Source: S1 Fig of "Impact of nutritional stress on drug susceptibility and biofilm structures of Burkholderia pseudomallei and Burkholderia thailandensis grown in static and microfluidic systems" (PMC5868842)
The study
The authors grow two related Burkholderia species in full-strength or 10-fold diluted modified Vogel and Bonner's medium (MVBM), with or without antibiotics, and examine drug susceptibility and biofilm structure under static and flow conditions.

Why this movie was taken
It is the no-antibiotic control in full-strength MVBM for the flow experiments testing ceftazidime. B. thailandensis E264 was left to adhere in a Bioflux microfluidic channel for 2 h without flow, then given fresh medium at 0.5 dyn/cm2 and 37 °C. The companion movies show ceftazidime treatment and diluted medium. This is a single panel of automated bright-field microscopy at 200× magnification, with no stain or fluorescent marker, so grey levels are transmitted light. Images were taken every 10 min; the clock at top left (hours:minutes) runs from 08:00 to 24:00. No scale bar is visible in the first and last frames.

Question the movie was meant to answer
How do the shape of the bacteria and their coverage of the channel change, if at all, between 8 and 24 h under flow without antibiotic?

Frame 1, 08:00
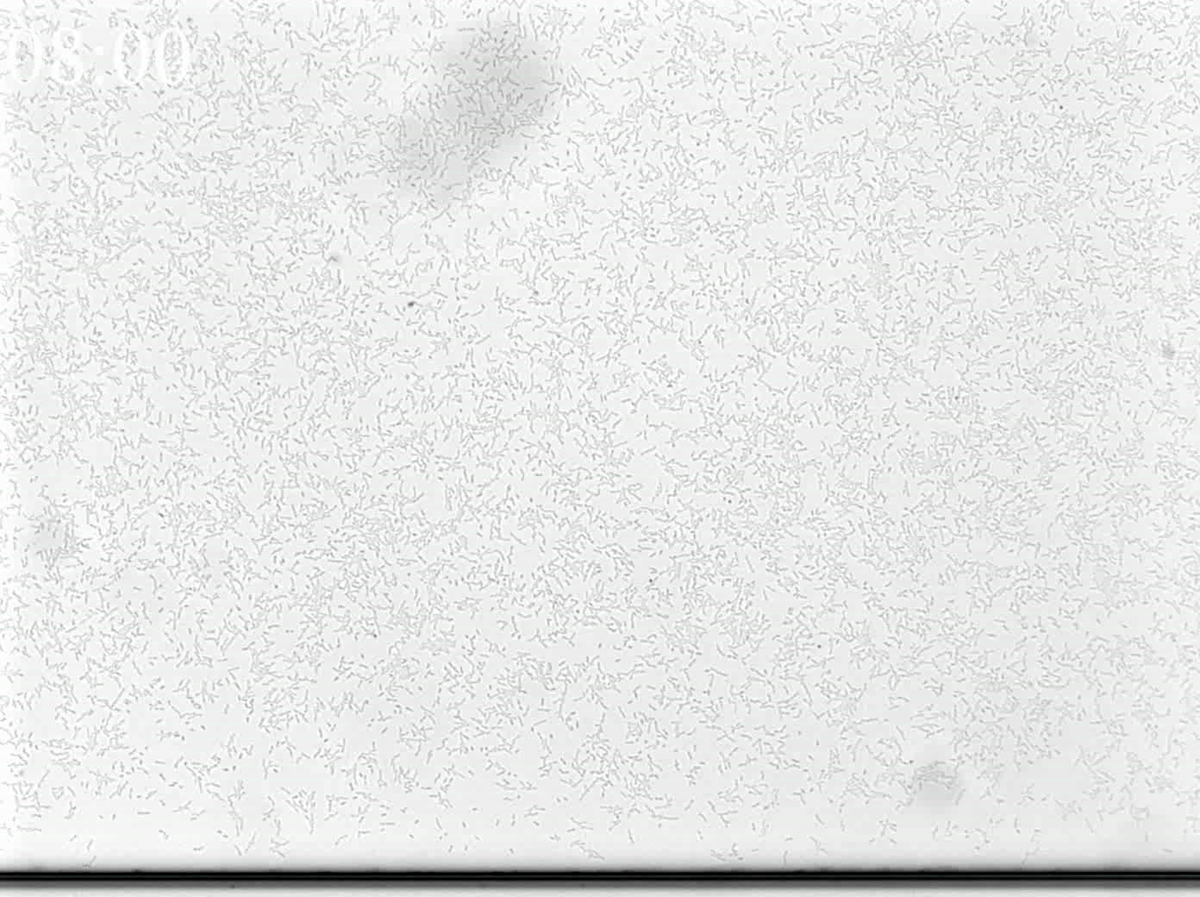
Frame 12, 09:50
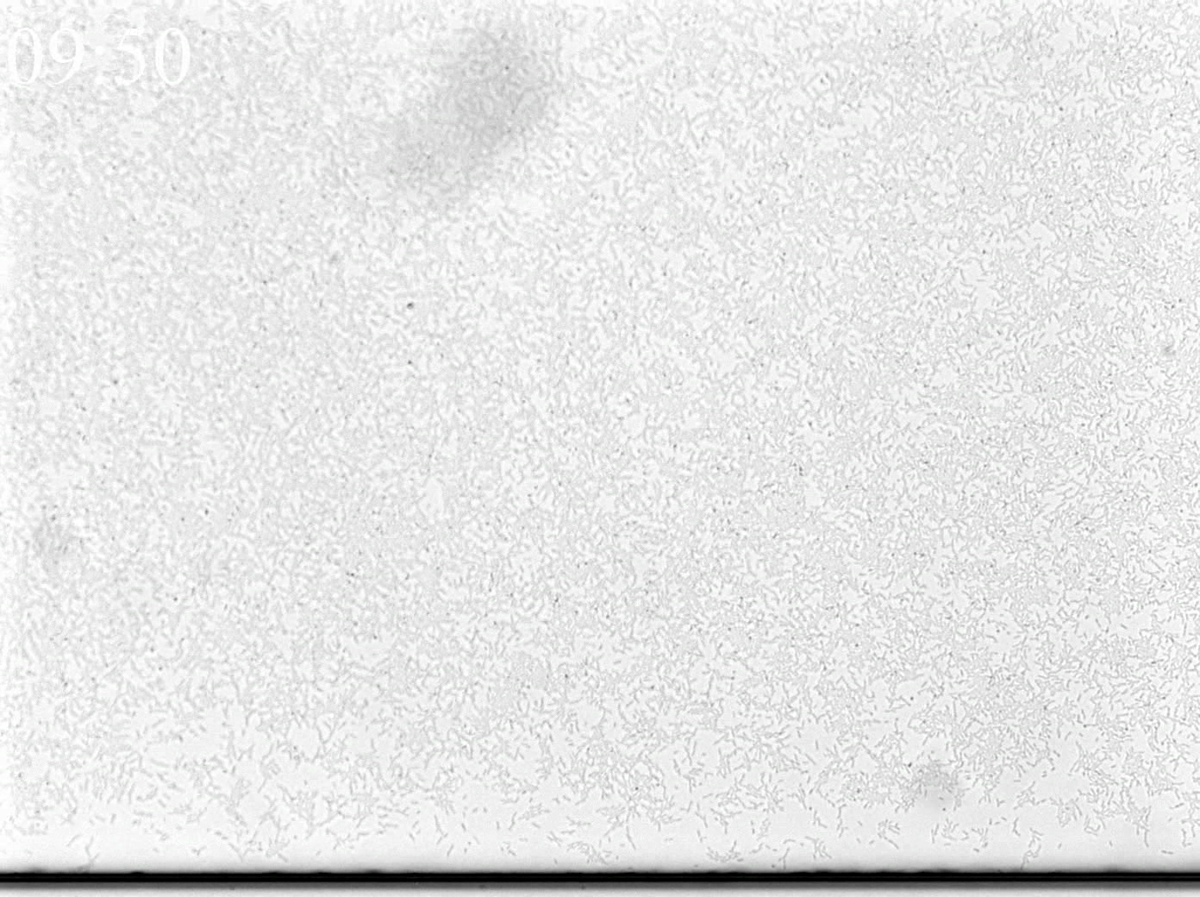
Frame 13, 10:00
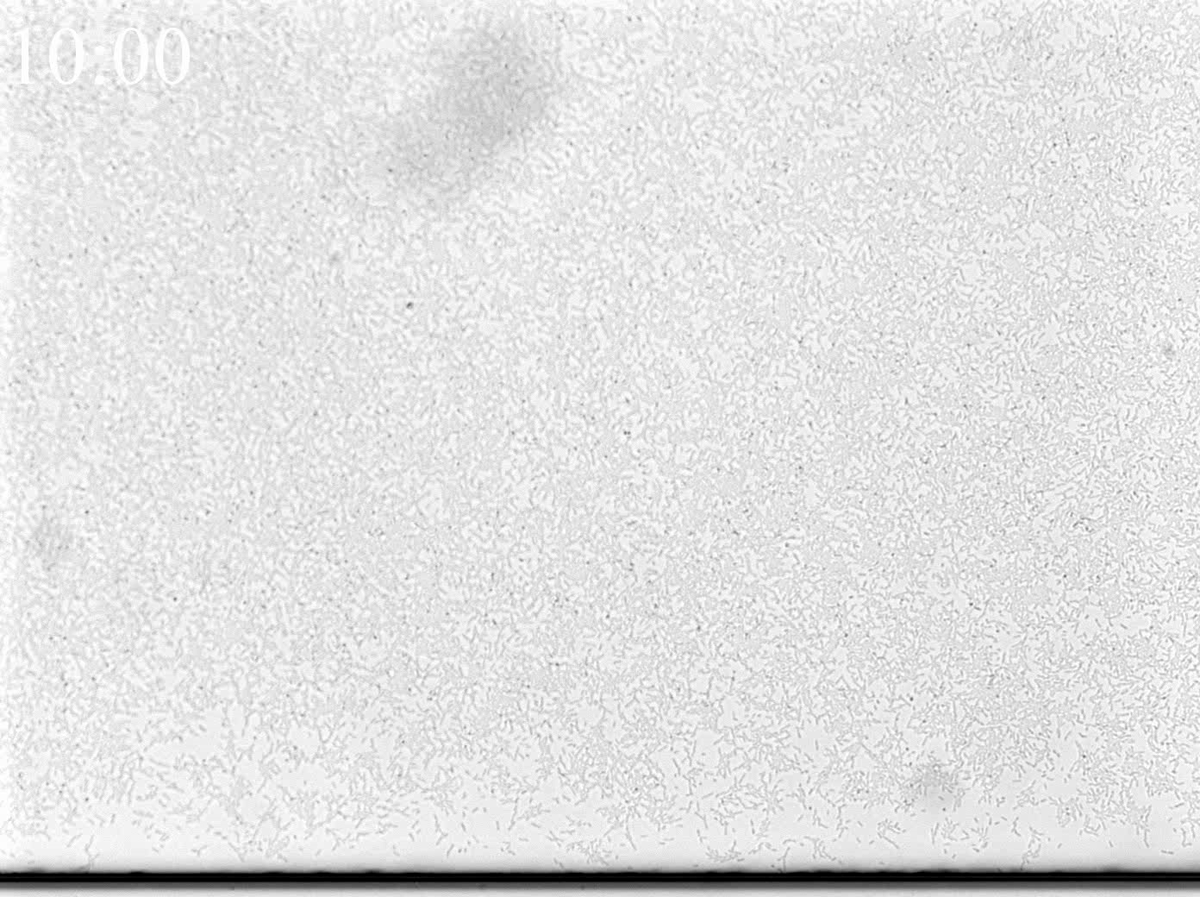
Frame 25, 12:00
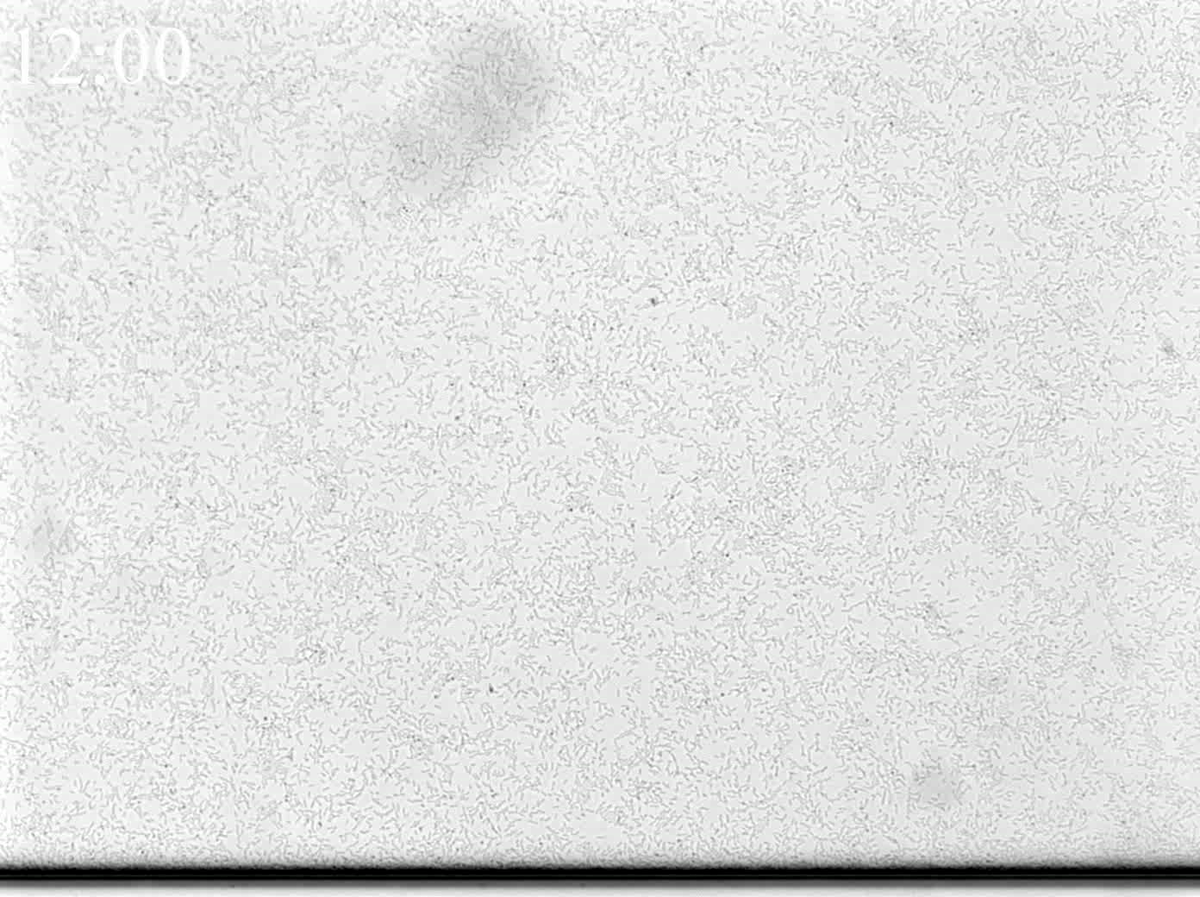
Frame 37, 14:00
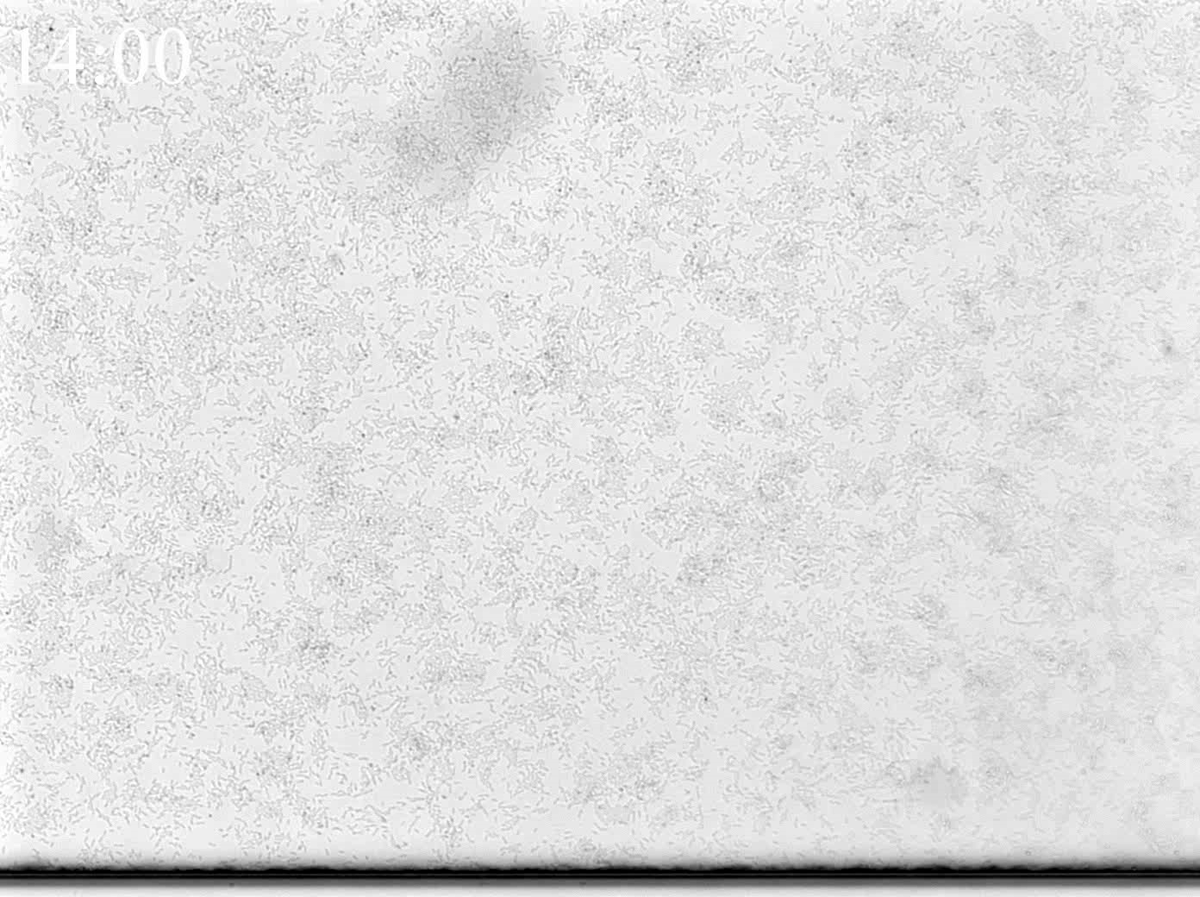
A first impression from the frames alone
A nearly complete monolayer thins cell by cell before any mounds exist. Seen: rods form an almost continuous mat by about 10:30. Gaps then reopen from about 10:50 and are widest around 12:30-13:00, with no peeling sheets and no change in typical rod length. Known: dispersal is usually described for mature biofilms, and constant shear alone should not suddenly reverse net growth. Inference: candidates are a density-triggered switch to motility or dispersal, an adhesion change when the surface becomes confluent, a nutrient or oxygen dip at confluence, or a flow or temperature disturbance. My notes record gaps opening at about the same clock time in the ceftazidime companion but not in the much sparser diluted-medium one. That fits either a density effect or a disturbance affecting some channels. The cells that stay then found the microcolonies, so this could be a reversible-to-irreversible attachment checkpoint.

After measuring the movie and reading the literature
Bacterial carpet fills, thins, then builds mounds
In one flow channel, rod-shaped bacteria paved the glass almost completely, then over about two hours bare patches reopened across the whole field, and the mounds of the later biofilm grew only after that thinning had begun.

What could not be tested comes first. The file holds one full-strength, drug-free channel, with no effluent count, no flow log and no mutants. Departure of cells into the flow, and its trigger, are inferred.

What is seen is solid. B. thailandensis rods pave the channel floor until almost no bare glass is left at about 10:40, and then bare glass returns. Gap area goes from 26% at 08:00 to 0.3% and back to 19% at 13:00. Gaps widen in 70 of 70 tiles and rod density falls in 56 of 70. Rods keep their length, while total rod length falls by 23%. Focus does sharpen around 10:00 and the codec makes steps, but the change survives matched blur and a comparison of the clean frames alone. The pattern of cells also changes most during this time and steadies afterwards. Patchiness is lowest at 11:30 and rises later, so thinning begins before clumping, but the two overlap: some late gaps are probably cells gathering. No single departure can be followed at 10-min steps.

Is it crowding or the clock? The strip beside the wall starts sparser. Its gaps bottom later than mid-channel in 17 of 20 columns, and between 10:40 and 11:00 it still gains rods while the centre loses them. That speaks for density. Against it, the lag is only 10-20 min, the rod-density measure agrees in just 13 of 20 columns, and the strip packs more rods than the centre before turning, and then loses more. Shear also differs there. The sparse diluted-medium channel does not thin, but it differs in medium. The ceftazidime channel opens gaps at a similar time (55 of 70 tiles, small change), confounded by filaments and focus. Density is mildly favoured; a shared disturbance is not excluded. The proposed attachment checkpoint is untested.

The paper does not describe this, though its Fig 6 control shows a fuller 10.5 h panel and a barer 12 h panel.

The nearest known result is close. In the same device and at the same magnification, S. aureus makes a thin mat, loses a subset of cells in an 'exodus', and builds microcolonies from the rest. Gram-negative relatives in kind are self-made release factors in P. aeruginosa and early dispersal in V. fischeri. My searches found no early exodus in Burkholderia, within open titles and abstracts only. What is left as new is one unremarked case in another organism, mechanism unknown.

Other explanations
1. Flow, temperature or medium disturbance at one clock time (about 0.2). For: S1 and S2 gaps turn at roughly similar times; the lag between wall and centre is only 10-20 min; the medium was switched in the treated channel at 8 h. Against: the wall strip still gains while the centre loses, and S3 shows no loss. Shear is lower at a side wall (known) and S3 differs in medium too, so it is not excluded.
2. Redistribution into clumps without net loss (about 0.15 as main cause; likely contributes later). For: patchiness rises after frame 22, overlap hides rods, 14 of 70 tiles do not lose rods. Against: rod density falls 113 -> 93 between frames 17 and 25 while patchiness is near its lowest.
3. Focus, codec or illumination artefact (under 0.05): blur and keyframe checks fail to remove it.
4. Cell shortening opening gaps at constant number (under 0.05): length constant, segments fall.

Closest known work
Nearest: PMC6960292 (opened): S. aureus in BioFlux, bright field at 200x, five strains: thin mat, peak at 3-7 h, 'exodus' of a subset with falling coverage, remaining cells dispersed on the wall, then microcolonies. Same sequence and device; differs in organism, and has a mechanism (nuclease, Sae-dependent, Agr-independent). Left as new: the sequence in a Burkholderia channel, mechanism unknown. The original 2014 exodus paper was not confirmed or opened (a guessed id failed).
PMC12844980 (opened at passages): models S. aureus growth, exodus and regrowth.
PMC7949062 (opened at passages): P. aeruginosa conditioned medium releases single attached cells, more so from dense cultures; not a growing mat.
PMC12186489 (opened at passages): V. fischeri early biofilm disperses at about 5 h in a static assay, in under 10 min.
PMC10272358 (opened at passages): quorum quenching lowers B. thailandensis E264 biofilm; the passages read describe endpoint biofilm assays, no early thinning.

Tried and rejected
Earlier estimate that the wall strip lags 30-40 min at the same packing was narrowed: that held for the extreme edge rows and gap distance only; a check gives 10-20 min, and packing by rods is not the same. Tiles off the wall with larger gaps at 09:30 bottom later (Spearman 0.80, 60 tiles), but gap size at 08:00 predicts this only weakly (0.23, p 0.08), and a brightness/focus gradient links the tiles, so it is not used as proof. Cell-area fraction from a relative threshold is nearly constant by design. Fixed-threshold skeletons follow contrast. Dark puncta (possible upright cells) follow focus: 679 already at frame 1 v 756 at frame 17. S2 tile timing was too broad to use. Pattern correlation over 12 frames could not tell who stayed. Mean brightness never rose during thinning, so it does not support loss, but lamp drift makes it unusable.

